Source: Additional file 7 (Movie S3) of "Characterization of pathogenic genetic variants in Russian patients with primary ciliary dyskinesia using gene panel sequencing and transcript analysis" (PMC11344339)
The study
The authors describe 21 Russian families diagnosed with primary ciliary dyskinesia, an inherited disorder of motile cilia, combining clinical examination, gene-panel sequencing, transcript analysis and high-speed video microscopy of airway cells.

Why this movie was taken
One such recording was made per proband. This one shows living ciliated respiratory epithelial cells from a brush biopsy of PCD-#03 II1, a 7-year-old girl carrying two heterozygous DNAH5 variants, c.2052+3G>T and c.8611T>C (DNAH5 encodes an outer dynein arm heavy chain). Cells were suspended in saline under a coverslip and filmed by phase contrast (40X objective), without stain or fluorescent marker. Whether this sample was nasal or bronchial is not stated. Acquisition was at 124 frames per second, for slow-motion viewing; playback speed is not given. The authors recorded top and lateral views; the first and last frames differ in field, so the file may join several clips. No scale bar or clock is visible in those frames.

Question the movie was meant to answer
Do this patient's cilia move, and if so, with what stroke pattern and coordination?

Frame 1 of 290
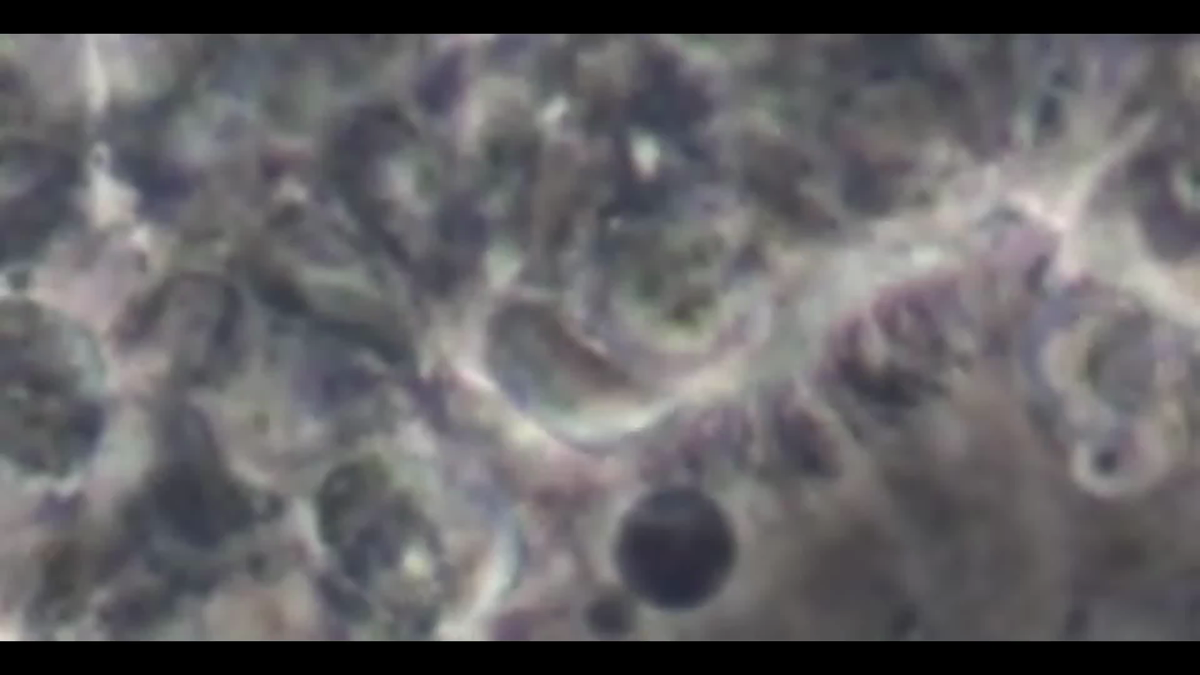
Multiciliated airway cells sit in a brushed-off sheet of epithelium, seen in side view, with their apical border forming the pale, phase-bright band that faces the saline. From that border a fringe of short, dark tufts projects into the fluid, most clearly beside the rounded cell at the sheet's edge. These are most likely bundles of cilia, so the patient's cells have probably built and docked their axonemes.

In healthy airway, each cilium bends because dyneins slide neighbouring microtubule doublets past one another. Outer arms supply much of the power and beat frequency, while inner arms and regulatory complexes shape the bend. Fast effective strokes and slower recovery strokes, coordinated between cells, then move mucus. DNAH5 is a heavy chain motor of the outer arm, and in other patients its loss typically leaves cilia immotile or barely flickering. This girl carries two DNAH5 variants, one near a splice site and one a single-base substitution in the coding sequence, so the recording asks how much stroke remains.

A single frame cannot show beating. The tufts differ somewhat in angle and crowding, which could reflect stalled cilia, different beat phases or simply the tilt of the tissue. The next frames must show whether they move.

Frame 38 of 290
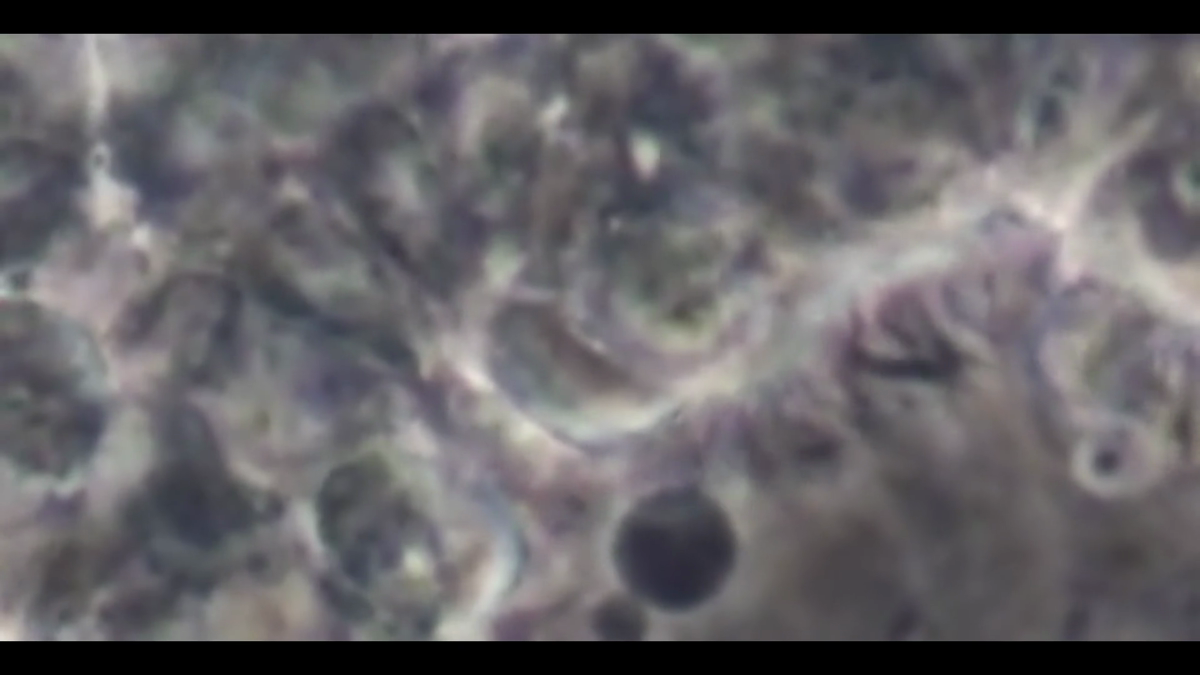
The cilia move. Along the free border of the sheet they repeatedly change angle and curvature while the apical band and the rounded cell beneath stay almost still, so the tissue is not merely drifting. This weakens the idea of a fully stalled fringe. In the clearest tuft, the shafts lean over until their outer parts lie nearly parallel to the cell surface, crowd together, spread apart again, then gather back into the bent position about 20 frames after they first took it. The tufts nearer the rounded cell also change shape, while those at the far end change less. A patch of tissue on the other side of the rounded cell flickers rhythmically too, probably cilia of another fold seen through the sheet.

Dynein-driven sliding is the likeliest source, though some cilia may be pushed by active neighbours. Inner arms could be doing the work, or some functional outer arms may remain, for example if the splice-site variant still allows some normal transcript. Motion alone cannot separate these. One repeat is too little to fix a beat frequency, and power and recovery strokes are not yet distinguishable. The bodies in the saline show no clear directed transport.

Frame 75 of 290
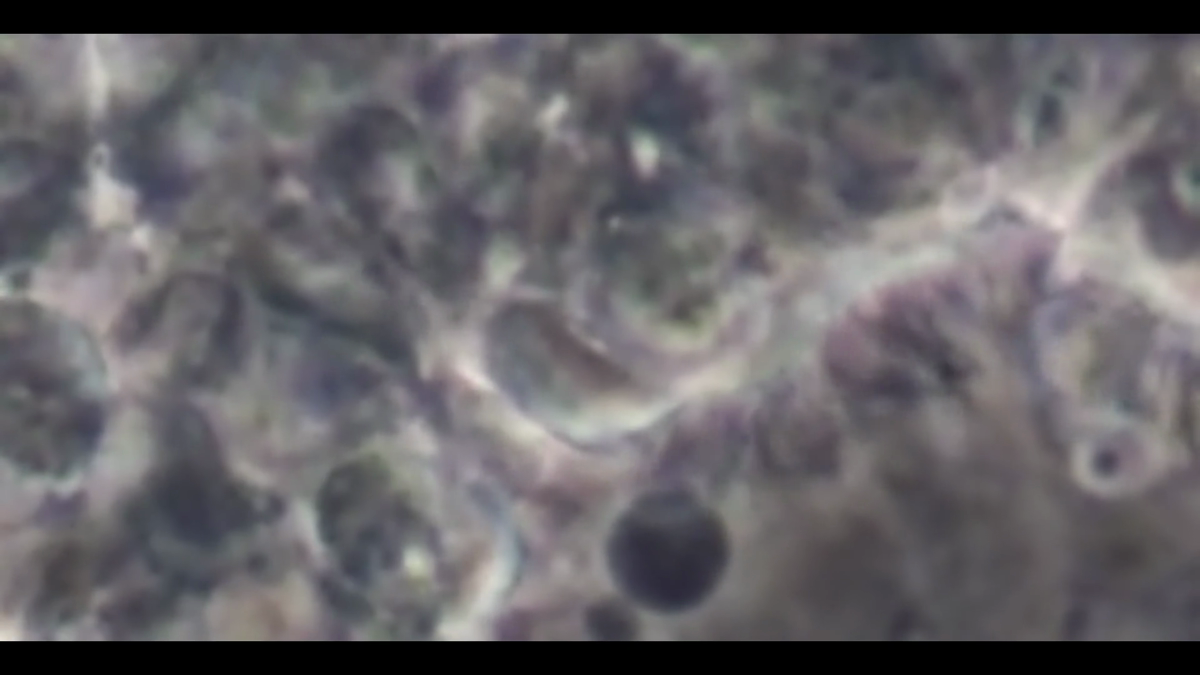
The cilia keep bending and recovering, so the motion is repeated and not a single twitch. In the clearest tuft, the shafts start bent with their outer parts pointing toward the far corner, draw back toward the rounded cell into a crowded knot, loosen into an open fringe, hook over toward the far corner again, then loosen once more. Large bends show that substantial axonemal sliding survives, which argues against DNAH5 loss that leaves every cilium immotile or barely flickering. Residual outer-arm function or inner arms could drive them.

Shafts within a tuft bend roughly together, probably helped by fluid coupling. The tuft beside the rounded cell sometimes bends with its neighbour and sometimes opens while the neighbour stays hooked, which could be metachrony or poor coordination. Cilia in the corner at the far end are not stalled: they make smaller bends at a slightly quicker rhythm, repeating about every 18 frames against about 21 for the clearest tuft. Cells along one border therefore do not share a single beat rate. The dark sphere beside the fringe rocks by about a tenth of its diameter and returns, so these strokes move it without carrying it off, perhaps because it is tethered.

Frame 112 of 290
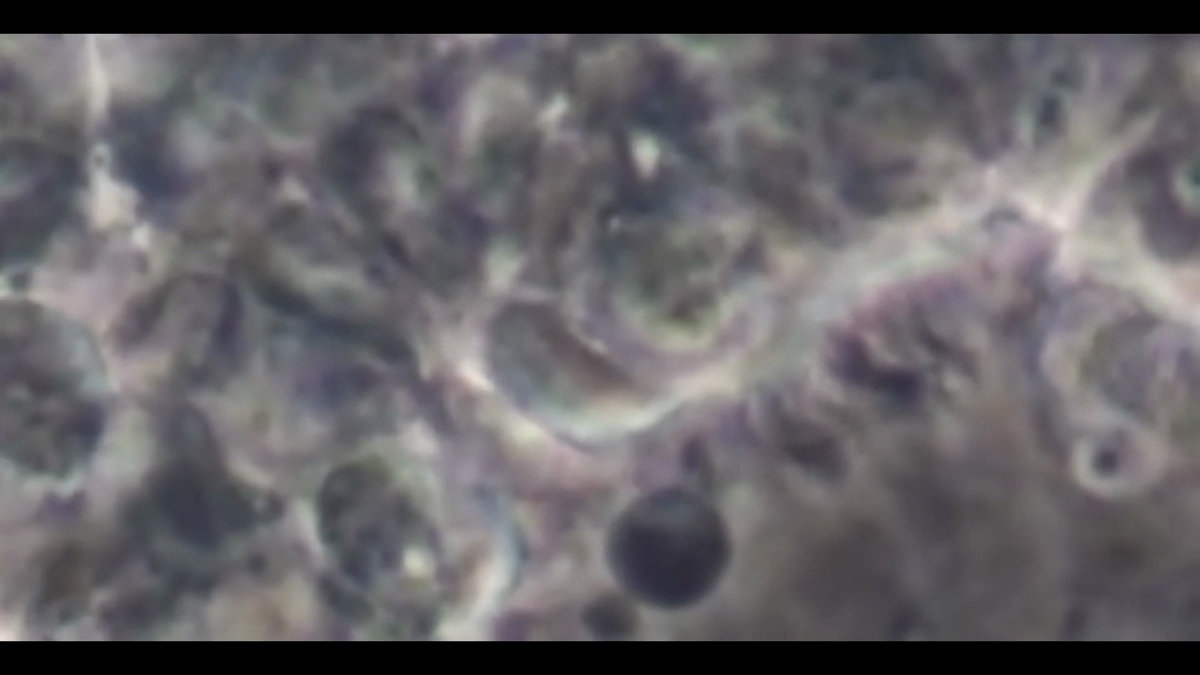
The cilia keep cycling between crowded, hooked and looser postures, with active sliding bending the shafts and elastic recoil probably helping them reopen. In the clearest tuft the shafts curve together like a comb and crowd into a dense hook, loosen and separate, then hook again by the end. Their convex sides face the rounded cell and their outer parts point toward the far corner.

The neighbouring tuft leans the same way but keeps a less regular rhythm. It condenses during both hooks of the clearest tuft and once more in between, while that tuft is open. The cilia therefore share an orientation, while their timing is only loosely linked, and fluid drag alone could pass some motion between them.

The whole tuft never stands fully extended at any point in the interval. Incomplete straightening from weak outer-arm drive could explain this, although in this side view a tuft tilted out of the plane would also look short. The dark sphere is displaced away from the fringe by roughly a tenth of its diameter and then returns, so force reaches it but effective transport remains undemonstrated.

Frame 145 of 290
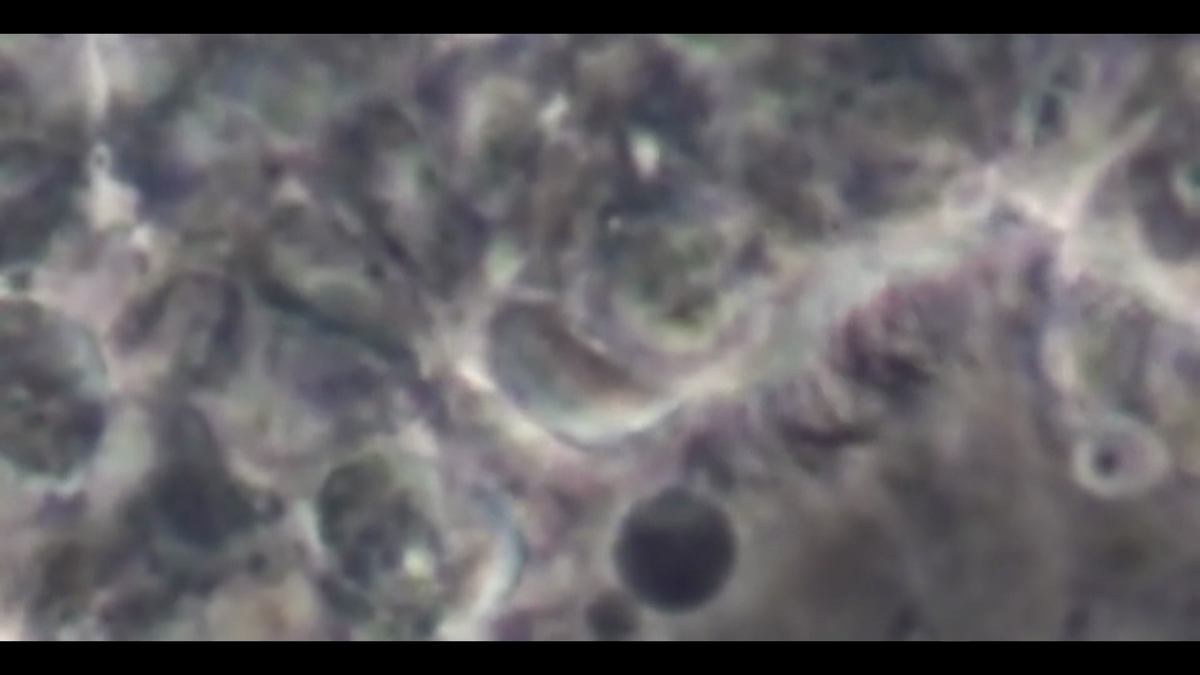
The two best-seen tufts keep beating, but not in lockstep. The tuft nearer the rounded cell first sweeps low along the surface while its neighbour forms a more open fan. It then stands up and loosens as the neighbour hooks tightly, and finally sweeps over again. Such offsets could be metachronal delay or imperfect coordination; a consistent travelling wave is not established.

Both tufts still point mainly toward the far corner when bent, so their orientation persists. The clearest tuft repeats its posture about every 21 frames. That is nearly six cycles per second if the file preserves every camera frame. About every third or fourth step shows a larger movement, which suggests skipped frames, and then the rate is nearer four and a half. The bends change smoothly from frame to frame, so a much faster hidden beat is unlikely.

The dark sphere rocks along the border twice, and once approaches the fringe and then backs away, by up to about a tenth of its diameter while the tissue stays put. Cilia or the flow they make probably push it, directly or through a tether. It shows little net displacement, so force reaches the fluid side without demonstrated clearance.

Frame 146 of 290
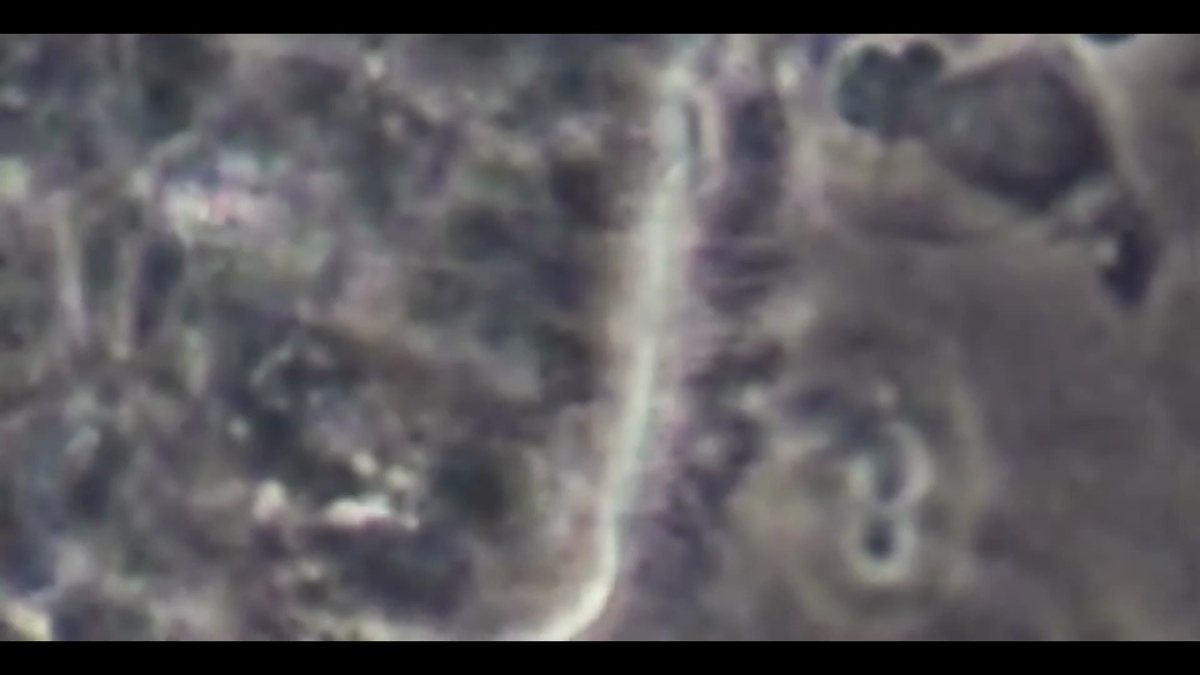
The recording has cut to another stretch of epithelium, so the abrupt change is not a cell response, and the beat cycles followed so far end here. The cells in this new side view hold a long, nearly straight apical border, and a dark ciliary fringe lines most of it. Ciliation therefore extends across what are probably several neighbouring cells, fitting a DNAH5 defect, which would be expected to affect the motor more than the building of cilia.

Midway along the border, some shafts stand out almost perpendicular to the surface, while those toward either end merge into denser, darker clumps. The upright shafts could be caught between strokes, beating with small bends, or stalled; one moment cannot tell. The hooked, moving tufts of the first field show what some of this girl's cilia can do, but not that these do the same.

Rounded bodies, probably shed cells or debris, lie in the saline beyond the tips and could reveal flow if they are free.

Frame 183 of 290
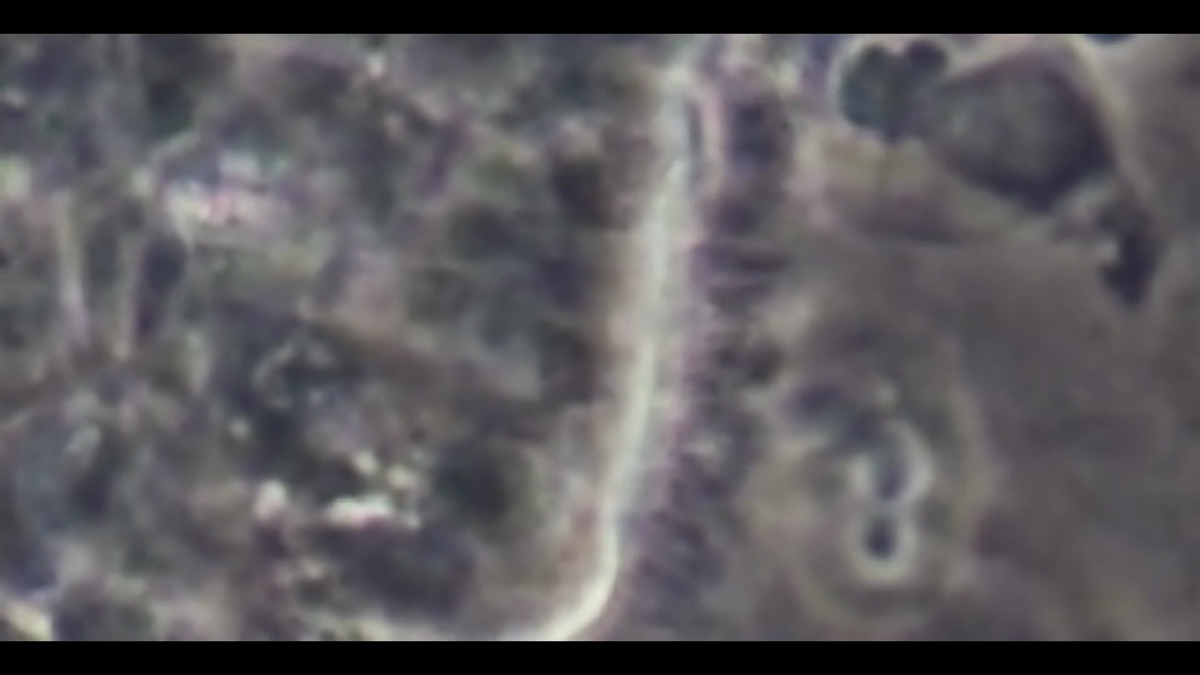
Neighbouring patches in this epithelium differ in how far they bend. In the tuft beside the paired round bodies, the cilia arch over and enclose a pale gap, then open and gather toward the border's curved end, then arch again. The arched posture returns twice, about 19 to 20 frames apart. That is roughly six cycles per second if every camera frame is kept, or about five if some are skipped as the uneven steps suggest, close to the first field's estimate.

The clump between this tuft and the upright shafts alternately curls and straightens with the same period. It moves less far, but regularly, so it is probably beating with its neighbour or being driven by it. The upright shafts midway along the border keep nearly the same angle, shifting by only about a twentieth of their length, which makes a mid-stroke snapshot less likely; they are stalled or bending very little.

All these cells should carry the same DNAH5 genotype, so brushing damage, adhering material or uneven residual dynein function might explain the contrast. The bodies in the saline barely move, so clearance again is not shown, though they may be stuck.

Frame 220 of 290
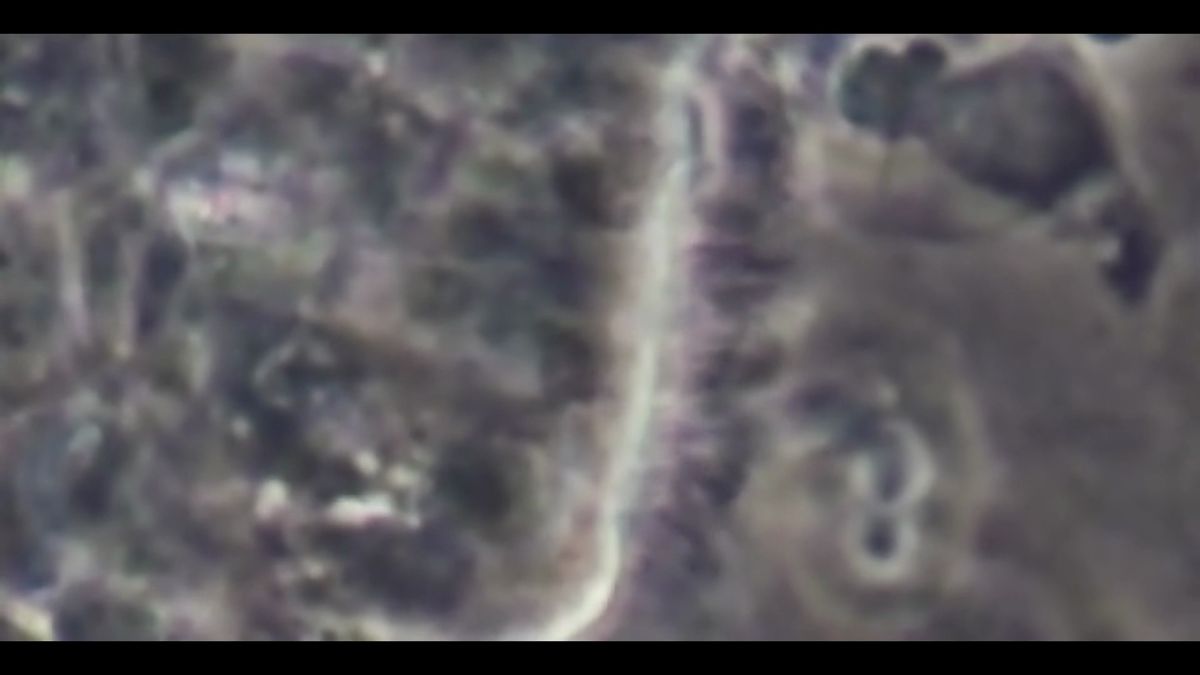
The tuft beside the paired round bodies completes nearly two more cycles, in the same order as before. Its cilia arch over the pale gap, close it as they swing, gather toward the border's curved end, then arch and gather again. The arch returns after about 20 frames, as it did earlier, so the beat is steady at about six cycles per second if every camera frame is kept, or five if some are skipped. Healthy nasal cilia filmed at room temperature beat at about 12 Hz (PMC8305583), so a rate this low would fit weakened outer-arm drive, and mild cooling alone would not readily explain it.

The clump next to it also curls and straightens twice with the same 20-frame period, so a linked rhythm does extend into this neighbour, with a smaller swing. The upright shafts midway along the border stay close to perpendicular, but they are not frozen: they rock by up to about a tenth of their length and bow slightly. They therefore probably bend weakly, or are nudged by the clump beyond them, which changes shape too. The bodies in the saline remain in place.

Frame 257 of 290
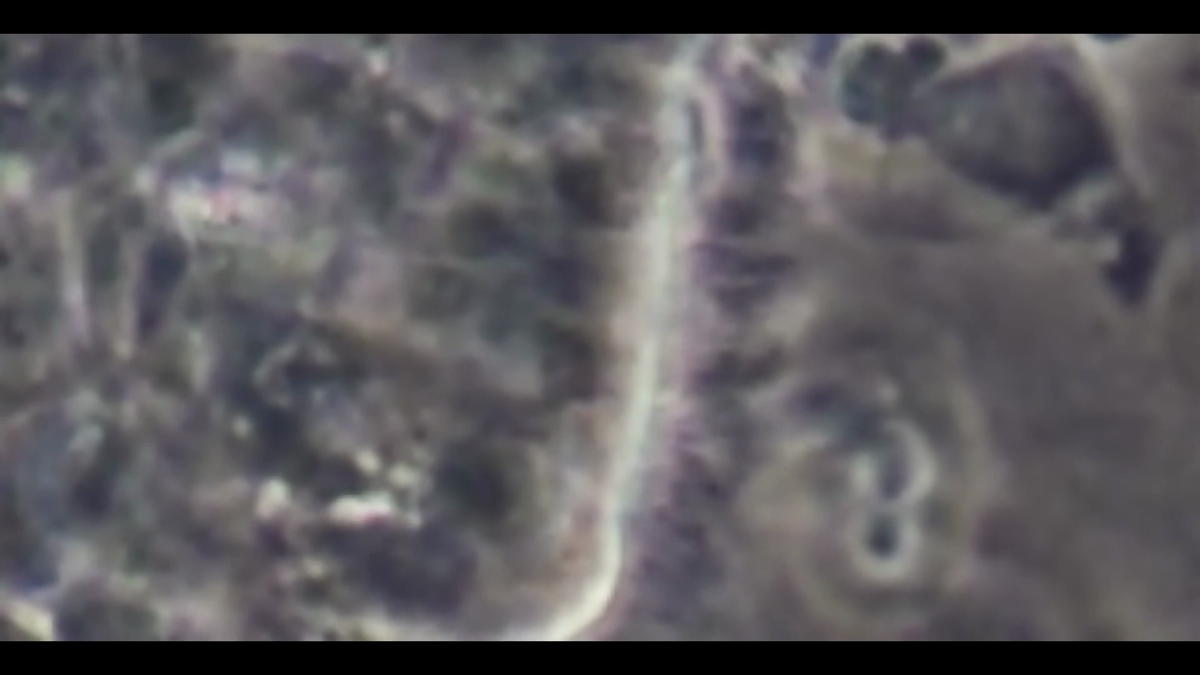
The tuft beside the paired round bodies repeats its cycle, so dynein is driving a sustained rhythm rather than isolated twitches. Its cilia arch around the pale gap, lose the gap as they collapse, arch again, collapse toward the border's curved end and begin to reopen. Successive arches stand about 20 frames apart, so the beat keeps its earlier rate of five to six per second. The posture changes smoothly through each cycle, which makes a hidden faster beat unlikely, but the direction of the effective stroke stays uncertain.

The clump next to it curls as the tuft arches, extends as the tuft collapses, then curls and extends again. Its rhythm is at least as regular as the tuft's, which favours active beating in step with its neighbour, although passive pushing remains possible.

The upright shafts beyond now rock visibly to and fro through a small angle, and the dark clump on their far side alternately compacts and stretches. Both repeat about every 26 frames, slower than the active tuft. They probably beat weakly on their own rhythm, because being dragged by the faster tuft would give them its period. The bodies in the saline stay put, so motion remains local without visible clearance.

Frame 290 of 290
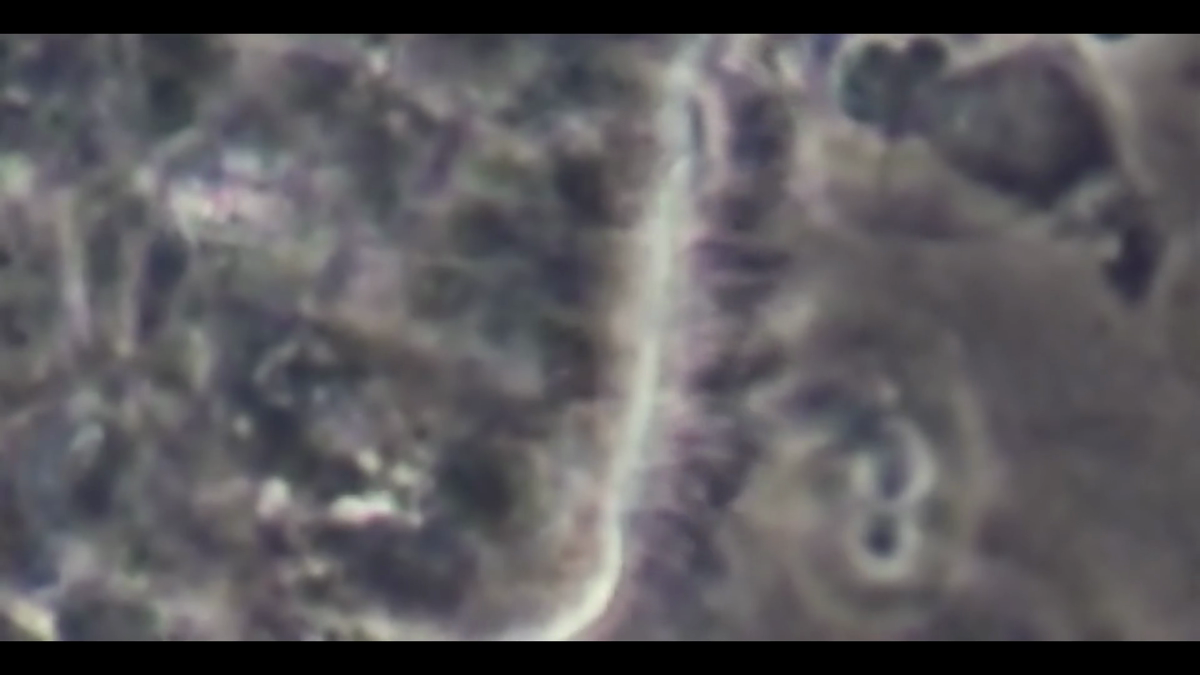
The tuft beside the paired round bodies runs one more full cycle: its cilia arch around the pale gap, gather and flatten toward the border's curved end, partly reopen, then arch and gather again. The arches again stand about 20 frames apart, so the rate holds at about five to six cycles per second. Flattening and reopening take similar times, so the stroke shows no clear fast and slow phase.

The adjoining clump again curls as the tuft arches and extends as it gathers, so the two stay coupled, by fluid drag, contact or matched beating of their own. The upright shafts beyond continue their small, slower rocking, out of step with the tuft, and the bodies in the saline stay put.

This patient's cilia therefore move rhythmically, but with unequal amplitude and rate and only local coordination. Residual outer arms or inner arms could power this; distinguishing them would need dynein staining or electron microscopy.

